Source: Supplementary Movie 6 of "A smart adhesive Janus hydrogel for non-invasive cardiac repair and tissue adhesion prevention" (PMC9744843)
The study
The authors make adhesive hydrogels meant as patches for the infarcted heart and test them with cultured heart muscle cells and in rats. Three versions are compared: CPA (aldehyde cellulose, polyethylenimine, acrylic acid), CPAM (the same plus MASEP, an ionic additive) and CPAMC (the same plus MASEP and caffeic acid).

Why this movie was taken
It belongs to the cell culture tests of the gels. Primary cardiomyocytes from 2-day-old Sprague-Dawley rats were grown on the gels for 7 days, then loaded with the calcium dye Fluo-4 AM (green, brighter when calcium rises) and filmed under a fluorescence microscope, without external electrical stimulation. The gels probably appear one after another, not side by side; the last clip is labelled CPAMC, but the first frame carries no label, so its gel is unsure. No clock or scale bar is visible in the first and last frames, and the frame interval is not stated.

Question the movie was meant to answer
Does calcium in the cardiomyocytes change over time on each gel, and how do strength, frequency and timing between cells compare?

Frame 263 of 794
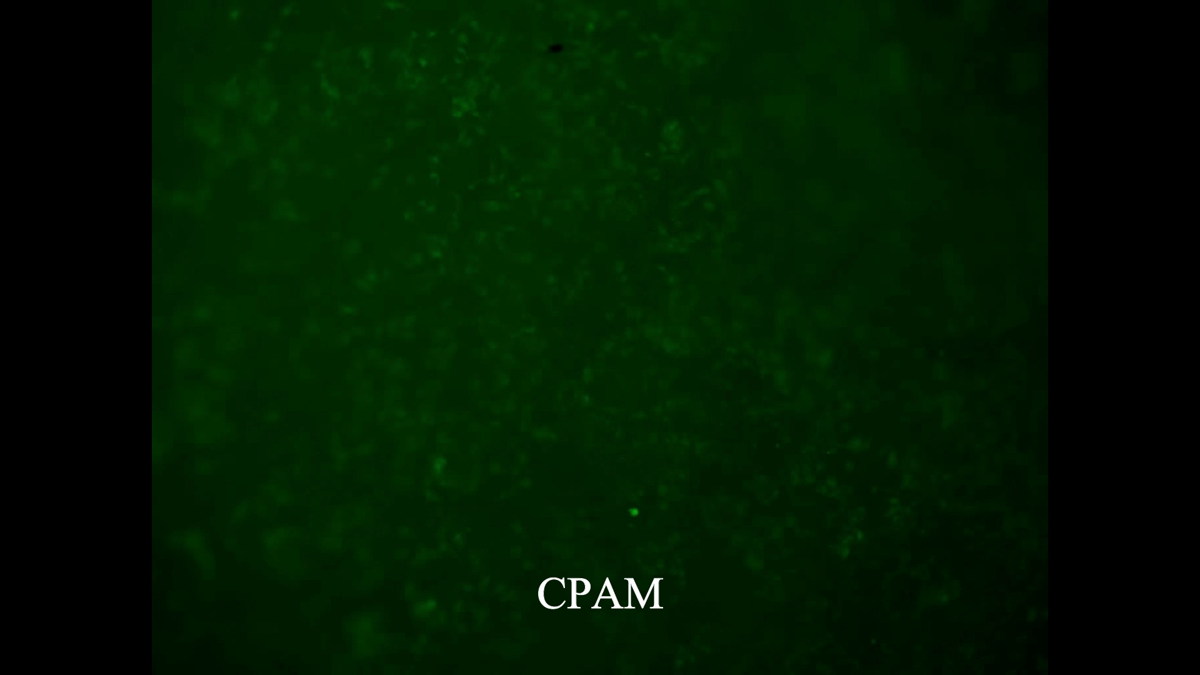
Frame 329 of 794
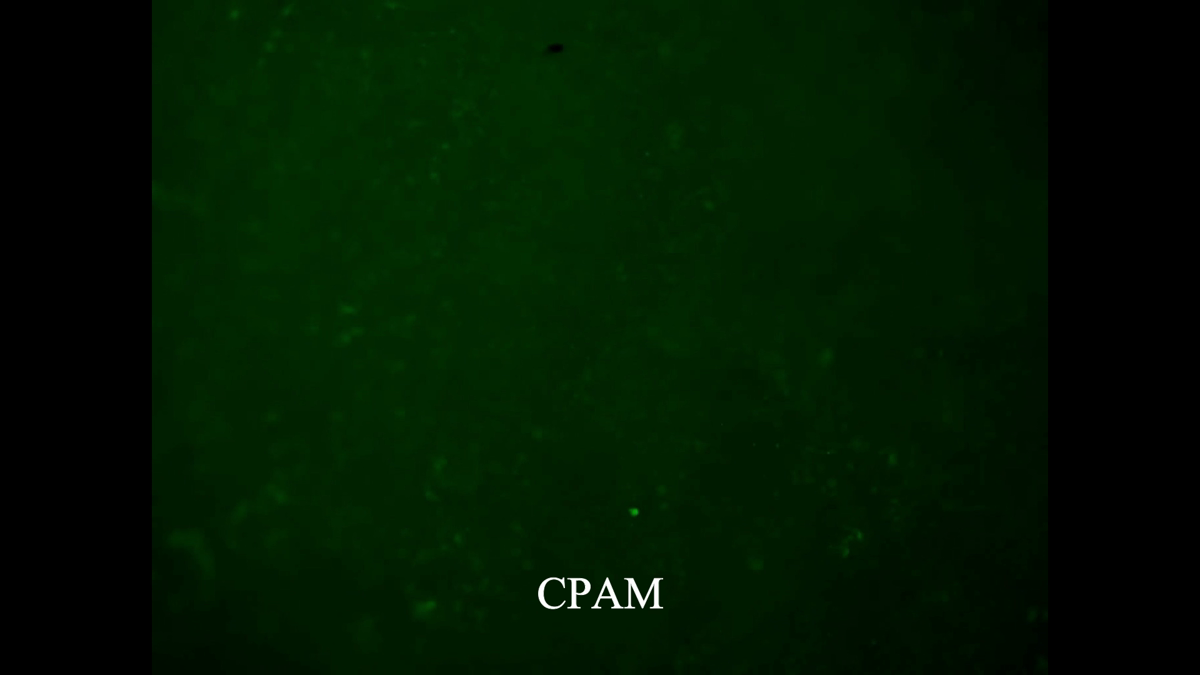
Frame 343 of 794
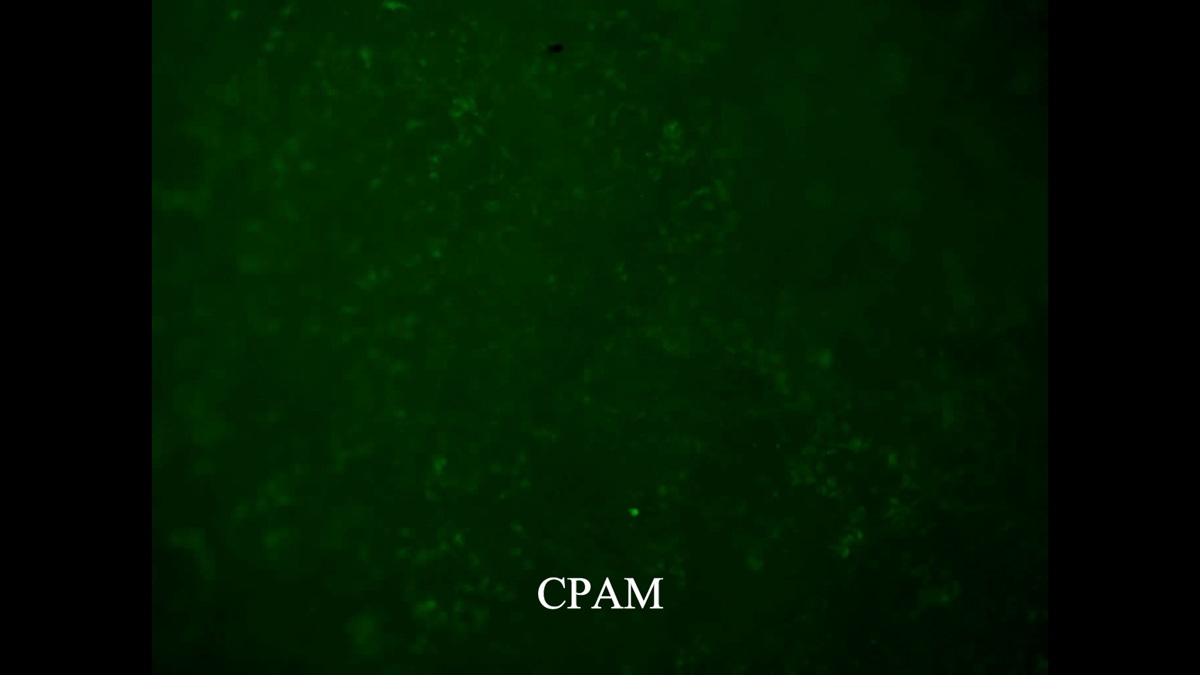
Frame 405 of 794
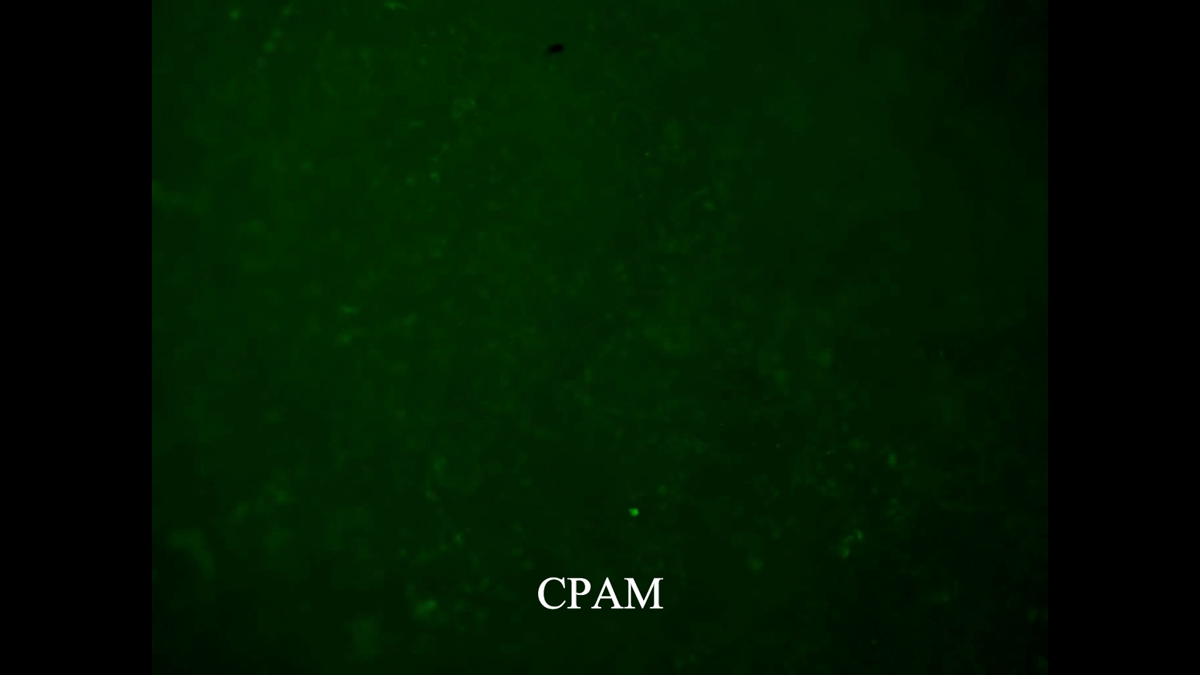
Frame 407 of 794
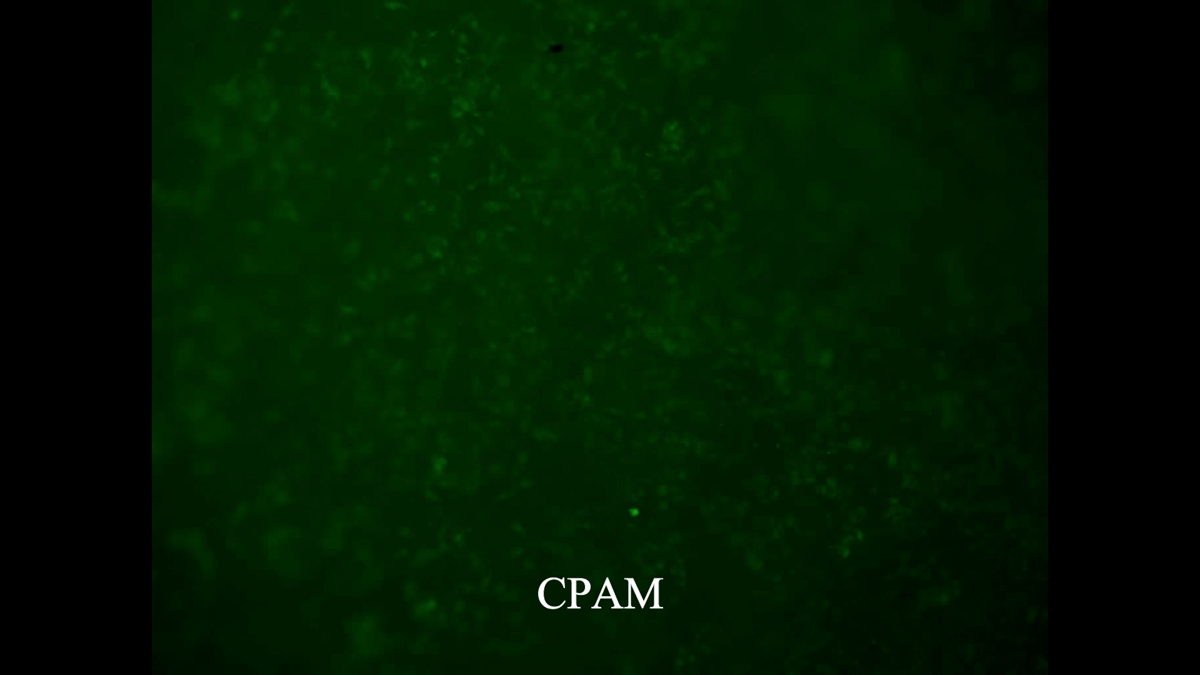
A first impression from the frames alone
Upper left region takes full part only in alternate beats (regional 2:1 response). Seen: the upper left fires fully in transients 1, 3 and 5 (near 263, 337 and 407), hardly in 2 and 4 (near 291 and 369), only partly in 6, and is again bright in 7 (near 497). The centre and right respond to the intervening beats. Known: 2:1 conduction block at a weakly coupled border and calcium alternans can both produce this. Inference: the layer is connected, but one region cannot follow every beat, so 'synchronous' would depend on which region was scored.

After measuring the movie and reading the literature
Left of heart-cell sheet misses early beats
In one filmed sheet of rat heart cells on one gel, nearly all cells counted in the left part joined three full calcium beats but few joined the two weaker beats in between, a split that the paper's three measuring spots could not show; the cause is untested.

What cannot be settled comes first. The cause needs voltage mapping, pacing and staining of this border; none can be had from a calcium movie of one field with few beats. The one test of mechanism that could be run, whether short intervals predict failure, is mixed.

The split itself is real. Of 92 cells in the left part of the CPAM field, 92, 91 and 89 respond on beats 1, 3 and 5 (onsets near 263, 331 and 407), but only 4 and 20 on beats 2 and 4 (near 287 and 365). Of 242 cells on the right, 240, 242 and 242 respond on beats 1, 3 and 5, and 187 and 214 on beats 2 and 4. Quiet intervals give 1-5 of 92 and 14-23 of 242. The border lies at about a third of the field width. The same left cells respond on neighbouring beats, so dead cells or poor dye loading do not explain it.

The first reader's description needs narrowing. The whole left part is affected, not only the upper left. Beats 2 and 4 are also small on the right. The pattern ends after beat 5: beat 6 engages 62 of 92 left cells but only 121 of 242 right cells, the event near 473-479 stays mainly right (12 of 92; 108 of 242), and beat 7 engages 52 of 92 on the left.

Beats come unevenly. Failures follow intervals of 24, 34 and 24 frames; full entries follow 44 and 42, a partial one 46. Beat 7, after only 16-20, should have failed and partly did not. So 6 of 7 fit. After beats 2 and 4, 33 and 26 of 92 left cells brighten late, which suggests a slow route or a second pacemaker. A clear lag into the upper left is seen on only two beats. I keep intermittent conduction failure as the likeliest reading, at about 55%, as inference; partly independent pacemakers come next.

In CPAMC, 15 of 16 events show no comparable split, but one field per gel cannot say what the gel does.

The paper does not report this. All three CPAM circles in Fig. 5d lie right of the border and give nearly identical traces; the text found is silent on CPAM timing, and the Supplementary Information has no calcium figure. The nearest paper opened, PMC4829862, already shows regional alternans and wavebreak in paced neonatal rat sheets. What is left is an unpaced example in one field, useful mainly as a caution about scoring synchrony from three spots.

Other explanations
1. Partly independent pacemakers, left usually captured by the right (25%; can coexist with block). For: left-only brightening in 33/92 and 26/92 left cells, right-side event near 473-479 (108/242 right, 12/92 left), beat 7 entering early. Against: beats 1, 3, 5 shared by 89-92 of 92 left cells.
2. Local calcium alternans, left electrically active but not releasing calcium (12%). For: calcium alone cannot exclude it; centre/right also go large-small-large-small-large over beats 1-5; beat 4 gives a small left response (20/92). Against: beat 2 on the left equals background (4/92), the edge is sharp, intervals are unequal.
3. Artefact of focus, contraction, compression or repeated frames (5%). Against: one-signed brightening in cell-sized spots, the same cells respond on beats 1, 3, 5, quiet intervals give 1-5/92, two cell-picking methods agree. For: timing and small late signals are limited by compression.
4. Response hidden because left calcium was still raised at beat 2 (46.2 at 281, 43.1 at rest, about 49 at peak); the right was raised too (35.1 against 32.2) and responded. At most a part.

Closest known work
Nearest: PMC4829862 (opened, passages): neonatal rat monolayers with reduced Cx43 and more myofibroblasts show islands of opposite-phase action potential alternans and wavebreak at their borders. Same: neighbouring regions of one rat sheet differ beat to beat. Left as new: only that it occurs without pacing, in calcium, in one field on this gel.
PMC11458432 (opened, passages): cardiac tissue on soft hydrogel, calcium, discordant alternans then local block on pacing. Differs: paced; graded change in transient duration.
PMC4452796 (opened, passages): spontaneous neonatal rat monolayers, fluo-4, several activation sites and unstable rate on PDMS. Differs: no regional 2:1 in the passages read.
PMC12477673 (opened, passages): grafted engineered tissue follows rabbit heart intermittently at 2:1-4:1. Differs: graft-host gap.
PMC6438583 (opened, passages): fibroblast-rich neonatal rat monolayers, conduction block; unidirectional block in the model.
PMC5644204 (opened, passages): more distant.

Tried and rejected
Steady 2:1: rejected, ends after beat 5. 'Upper left only': rejected. Simple interval rule: 6 of 7 beats fit, beat 7 does not. Extra beat at 421-445: not supported (left -1.45, right -0.47). Full-beat-based cell choice: biased, repeated with cells from the median image; same result. Whole-field mean: hides the split. Matching Fig. 5d for a frame rate: failed. Splice and saturation: none found inside the clip. Literature searches found no exact case of spontaneous regional 2:1 on a hydrogel; the search covers only titles and abstracts of open papers.

